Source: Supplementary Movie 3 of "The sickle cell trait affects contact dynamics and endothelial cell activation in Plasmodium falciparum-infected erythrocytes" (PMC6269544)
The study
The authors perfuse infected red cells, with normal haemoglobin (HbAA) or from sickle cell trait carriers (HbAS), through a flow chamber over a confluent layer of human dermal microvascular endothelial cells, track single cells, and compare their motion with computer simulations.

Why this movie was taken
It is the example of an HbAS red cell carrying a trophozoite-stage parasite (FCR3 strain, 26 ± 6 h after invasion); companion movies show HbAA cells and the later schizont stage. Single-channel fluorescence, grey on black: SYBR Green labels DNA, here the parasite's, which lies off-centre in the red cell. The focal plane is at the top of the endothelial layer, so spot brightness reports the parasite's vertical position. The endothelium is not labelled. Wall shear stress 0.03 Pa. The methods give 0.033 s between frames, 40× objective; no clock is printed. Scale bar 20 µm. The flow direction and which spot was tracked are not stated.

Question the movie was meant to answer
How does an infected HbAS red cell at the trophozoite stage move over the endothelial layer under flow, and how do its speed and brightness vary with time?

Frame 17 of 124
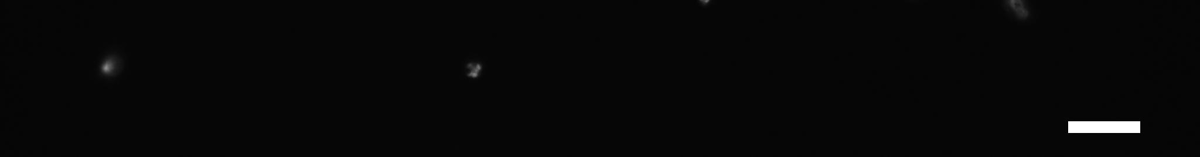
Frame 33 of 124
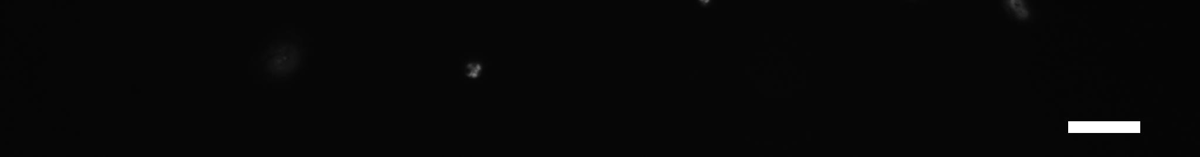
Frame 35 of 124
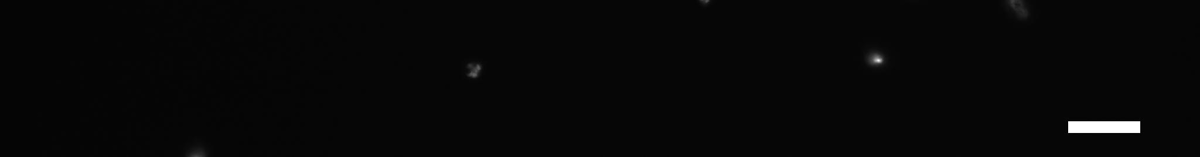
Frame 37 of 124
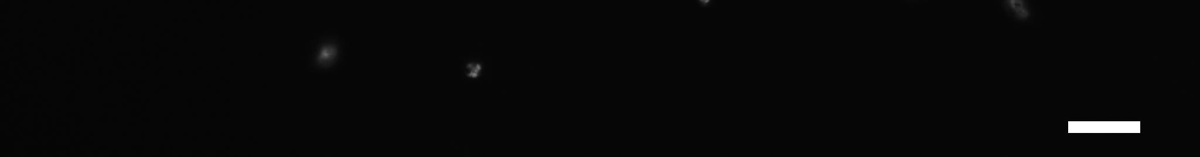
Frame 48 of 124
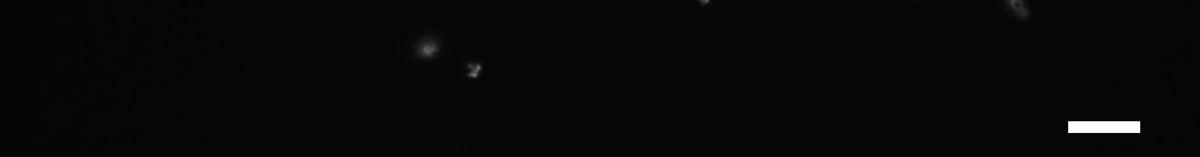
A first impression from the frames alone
Rotation of a parasite about 3 µm off-centre is enough to account for the speed swing, leaving little need for adhesive braking. Notes: the turn period is about 0.8 s (about 7.8 rad/s), and parasite speed runs from roughly 54 to 72 µm/s when low to 100 to 120 µm/s when high. Inference: half of that swing, about 24 to 27 µm/s, divided by the rotation rate gives a parasite about 3 to 3.5 µm from the rotation axis, which fits inside a red cell of about 4 µm radius. A rigid body turning forward would therefore reproduce most of the speed trace with its centre moving nearly steadily at about 82 µm/s. Parasite speed should not be read as host-cell speed, and slow phases are not by themselves evidence of PfEMP1 bonds. A disc tumbles unevenly, so the estimate is rough.

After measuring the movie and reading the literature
Parasite's circling may explain much apparent speed swing
In three trophozoite-infected red cells the glowing parasite speeds up and slows down as an off-centre spot on a turning body would, and in the one flip where cell and spot were both tracked their speeds differed, but nobody has yet shown how much of the swing is sticking to the vessel wall.

The deciding test, membrane and parasite together in an HbAS cell with and without receptor block, does not exist in these movies. The claim is therefore about what the tracked spot can and cannot tell us.

A parasite off-centre in a turning cell lags the cell when passing along the bottom and leads it over the top. In Movie 3 the spot does this for four turns at 7.8 rad/s: 65 µm/s when low, 105 when high, after removing 15 misplaced or torn frames. The departure from smooth drift is a once-per-turn oscillation equal to an offset of about 2.6 µm (2.46-2.73 leaving out any turn), below the reader's 3-3.5. A twice-per-turn term of 0.3 µm would have been detected; 0.09 was found in that fit, up to about 0.25 in others. The pattern holds in 3 of 3 trophozoite fluorescence cells, with offsets from 1.45 to 2.7 µm and small phase errors. One schizont shows no clear oscillation.

In phase-contrast Movie 5 one flip could be tracked for both outline and parasite. The parasite passes from 2.0 µm ahead of centre to 1.9 behind; the outline goes 25 to 33 to 20 µm/s while the parasite stays at about 19-25. In this flip, parasite speed is not cell speed.

Three results cut against the first reader. The Movie 5 outline is not steady: it ranges over 44-67 and later 17-34 µm/s, without significant locking to pose, variation similar in size to the Movie 3 swing. Its 2.0 µm offset would yield only about three-quarters of that swing (inference). And it drops from 60 to 30 µm/s in a few frames and stays slow, so capture or descent matters too. Any once-per-turn braking of the whole cell would be hidden inside the fitted offset. Circling as the main contributor is about 60% likely; 'little need for adhesive braking' is not shown.

The paper plots this trace (Fig. 1e) and the anticorrelation across many cells (Fig. 2d). It uses the off-centre parasite only to read height, and compares spot speed with simulated cell-centre speed, which cycles twice per turn. Its contact maps (Fig. 7c) take brightness maximum to minimum as a quarter turn, where an off-centre parasite implies a half. The marker effect is textbook; I did not find it discussed for this assay in a limited search.

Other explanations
1. Whole-cell adhesive braking once per turn, from uneven knobs or a lopsided cell: about 20-25% as main cause. Same signature as circling in Movie 3; not excluded. Against: in 1 of 1 dual-tracked flip the outline sped up during the pass inferred to be parasite-low.
2. Braking or height change of a symmetric disc, expected twice per turn as in the simulation: unlikely as main cause in 3 of 3 cells, second harmonic about 0.25 µm or less. Movie 5 outline speed was not significantly pose-locked, so it neither shows nor rules out a small effect.
3. Irregular centre-speed changes (endothelial relief, patchy capture): real in Movie 5; could add to any one turn, but four similar turns in Movie 3 argue against it as the main cause.
4. Defocus bias of position: unlikely; intensity-weighted and peak-weighted speeds agree closely.
5. Scrambled frames: not the cause; the swing survives their removal and recurs in movies without duplicates.

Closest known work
Nearest opened: PMC6269544 (source): same traces; off-centre parasite used for height only; parasite speed set beside simulated cell-centre speed. Left as new: the once-per-turn harmonic in 3 cells, and marker and outline speeds differing in 1 flip.

PMC7066226 (passages opened): trophozoite flipping and schizont rolling on CD36 cells at under 1 µm/s; the passages read do not separate marker from cell speed.
PMC3665641 (keyword check only): no match for flipping, centroid, fluctuation or tumbling terms.
PMC3228770 (search listing only, not opened): multiscale malaria red-cell model.
The source's refs 14 and 26 did not appear in the open search and were not read. That an off-centre marker on a rolling body speeds and slows is textbook kinematics.

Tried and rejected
Forward-only template tracking in Movie 5 lost the parasite at frame 79; redone from two seeds, frames 79-80 interpolated. Harmonic fits of the Movie 5 outline are unstable with so few turns (first harmonic; second harmonic 0.97 or 2.69 µm by trend order for frames 66-98); not used. My earlier statement that outline speed peaks near edge-on poses was not supported by the shift test and is withdrawn. Height from blur was dropped because lens aperture is not given. The main-movie speed correlation in a check takes equal steps across gaps and is not used. Movie 2 speeds in a check used the wrong scale; a check replaces them.

